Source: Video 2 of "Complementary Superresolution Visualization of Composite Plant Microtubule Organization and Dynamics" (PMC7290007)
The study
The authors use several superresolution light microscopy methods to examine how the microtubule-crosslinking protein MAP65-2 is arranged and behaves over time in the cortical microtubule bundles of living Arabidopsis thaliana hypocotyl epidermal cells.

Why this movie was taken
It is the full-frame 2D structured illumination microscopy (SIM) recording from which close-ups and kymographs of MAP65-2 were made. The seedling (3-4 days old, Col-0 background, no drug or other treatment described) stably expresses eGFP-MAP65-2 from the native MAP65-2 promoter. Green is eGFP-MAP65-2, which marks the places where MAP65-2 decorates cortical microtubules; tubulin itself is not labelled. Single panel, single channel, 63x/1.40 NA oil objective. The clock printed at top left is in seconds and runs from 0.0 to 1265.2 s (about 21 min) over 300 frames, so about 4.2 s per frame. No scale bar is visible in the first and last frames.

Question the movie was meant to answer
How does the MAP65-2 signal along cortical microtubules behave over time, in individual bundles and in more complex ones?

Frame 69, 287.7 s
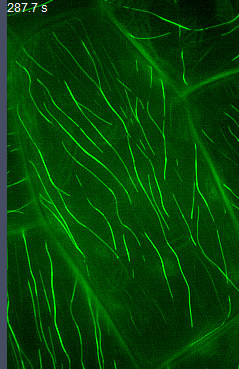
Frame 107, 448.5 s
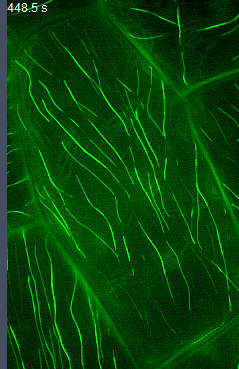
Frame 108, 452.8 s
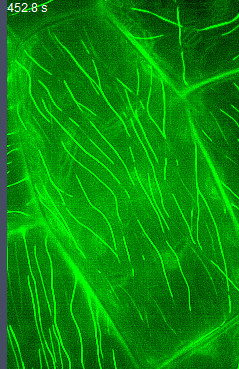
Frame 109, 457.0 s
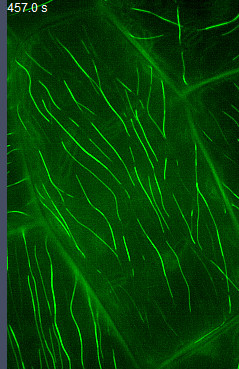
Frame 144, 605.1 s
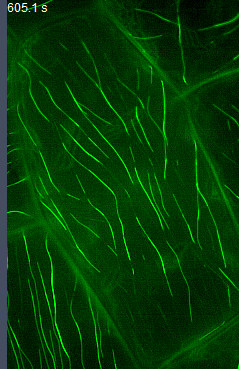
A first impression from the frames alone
Decoration repeatedly shrinks back to short stubs at fixed places, then regrows from them. Seen: three tracks are repeatedly reduced to a short stub at nearly the same position and of similar length. The left neighbour's upper stub is present around frames 60-86, 120-144 and 248-300, with a longer or continuous strand in between. The stub to the upper right recurs in most sampled frames from about 94 to 300, and lengthens downward at times (around 265). The stub right of the bend is there around frames 77-171, becomes part of a longer strand around 197-265, and is a stub again by 273. The notes describe gaps on single tracks, but not this shared stopping point. Known from other work: MAP65/Ase1-family crosslinkers, with partners such as CLASP, can favour pausing or rescue in overlaps. Inference: each stub could be a short stable overlap or anchored minus end where shrinkage is halted and from which regrowth starts, which would explain why paths outlast individual overlaps. MAP65-2 unbinding down to a protected patch is an alternative.

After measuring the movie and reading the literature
One stub regrows; two are fixed patches
In one living plant cell, one of three crosslinker-coated tracks repeatedly shrank to a short piece and regrew from it, while the other two short pieces simply stayed put as neighbouring ends grew toward them and shrank away, and a shared stopping point was not demonstrated.

MAP65-2 marks overlaps of cortical microtubules, so a moving end of its signal should follow a moving microtubule end. The first reader thought three tracks shrink to similar stubs at a shared stopping point and regrow from them. Kymographs along eleven tracks of the drift-corrected movie support this for one track of three.

The left neighbour behaves as described. In six of six visible retractions its end shrinks quickly, halts with a remnant left, and re-extends slowly, in some cases after a long wait. Stops lie within 9 px, about 1.9 um. That is no tighter than even spread over its range (p=0.15; 0.074 with another window).

The other two stubs differ. The patch right of the bend and the short strand up and right of it keep nearly fixed edges for about 15 minutes. Neighbouring ends grow toward them and retract to points well away, so apparent lengthening is mostly a neighbour joining. I suspect overlaps bounded by static minus ends, but polarity is unlabelled. An early sign that the patches brighten when a neighbour arrives did not survive a control for blur and exposure (ratios 1.01-1.12, p 0.095-0.33), so I withdraw it.

A shared stopping place is not shown. Across 69 stops at 15 ends, stops at one end resemble each other more than shuffled ones (p=0.0001), but tracks differ in room to shrink. Compared with even spread over each end's own range, one of 14 ends falls below 0.05, none after correction, and the overall p is 0.056. The one suggestive case faces the upper-right patch: eight stops, SD 2.4 px. Its p ranges from 0.0001 to 0.095 with the window assumed, it was picked afterwards, and its stops lie about 2 um from the stub.

Video 3 has one clear repeat of shrinking to a stub and regrowing. In Video 1, tubulin and MAP65-2 fluctuate together on four of four tracks after detrending (r 0.47-0.62), which argues against MAP65-2 leaving alone, though in another cell and line.

The paper already plots these cycles from this movie in Fig 8D and gives rescue frequencies; Fig 10 reports rates, not stop positions. In vitro, MAP65-1/4 bundles are known to cut shrinkage short. What is left is modest: two of three stubs are fixed patches, and one end may return to the same place. Tubulin and plus-end labels, with many more ends, would be needed to test either cause.

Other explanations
1. Dedicated stopping sites (CLASP, repaired lattice, MAP65-rich spot). For: D neighbour (8 stops, SD 2.4 px; p=0.0001 with its 37 px window). Against: D p=0.095 over its own range; 1 of 14 ends below 0.05 before correction, none after; D picked after the fact and its stops lie about 2 um from the stub; no marker. About 15%.
2. Decoration ends where the antiparallel partner ends, while the microtubule goes on undecorated. For: straight static edges (T3 at 74 px, D at 24, T2 at 109, B at 8). Against for track 1: halts fall inside a stretch decorated at other times and vary by 9 px. About 55% for static edges, 15% for track 1's halts.
3. MAP65-2 leaves while tubulin stays. For: tubulin unlabelled in this movie. Against: sharp moving fronts; co-fluctuation on 4 of 4 Video 1 tracks and Fig 7, in other cells. About 10%.
4. Loss and renucleation at one place. Against for track 1: remnant stays visible. Open for T3 at 74 px. About 5% for track 1.
5. Artefact. Drift sub-pixel, neighbouring tracks behave oppositely at the same time, fronts smooth over tens of frames. Under 3%.

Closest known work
PMC7290007 (source, opened): the same movie and the same retraction-regrowth cycles (Fig 8D). Left over: where the stops fall, and that 2 of 3 named stubs are fixed patches.
PMC3578873 (opened, passages), nearest outside paper: in vitro MAP65-1/4 bundles are rescued before reaching the seed, depolymerization shortens from at least 5 um to about 2 um, and in the model MAP65 bonds can stop depolymerization near the end of the adjacent microtubule. Same: truncated shrinkage in MAP65 bundles. Differs: purified proteins, not MAP65-2 in a cell, no repeated stops at one place. It relays Shaw and Lucas (no significant difference in rescue frequency, bundled vs unbundled) and Lucas et al. (numerous rescues in bundles); not opened by me.
PMC3260198 (not opened, abstract): GMPCPP islands induce rescues in vitro.
PMC7280784 (not opened, abstract): CLASP and lattice repair.
No hit in my searches described repeated stops at fixed places on plant cortical tracks; searches cover open titles and abstracts only.

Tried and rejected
Drift, focus, bleaching, repeated frames: too small. One shared mechanism for the three stubs: rejected, 2 of 3 are not sources of regrowth. Patch brightening (1.17 vs 0.80 etc.): withdrawn after control. Video 1 raw correlations (0.58-0.74): replaced by detrended values; path c dropped because it doubled back. Clustering by shuffling between ends (p=0.0001) and constant-hazard CV: true but not specific; own-range test is p=0.056. The 22 px window first used for D in a check was borrowed from track 1; redone. T3b events (static edge noise) and one E group starting at frame 1 dropped; T2_113 had 2 stops and was left out of the own-range test; duplicate plateau events merged by hand. Not runnable here: tubulin, EB1, CLASP or gamma-tubulin labels, or a clasp mutant. Complete losses and the hidden start of retraction were not counted.

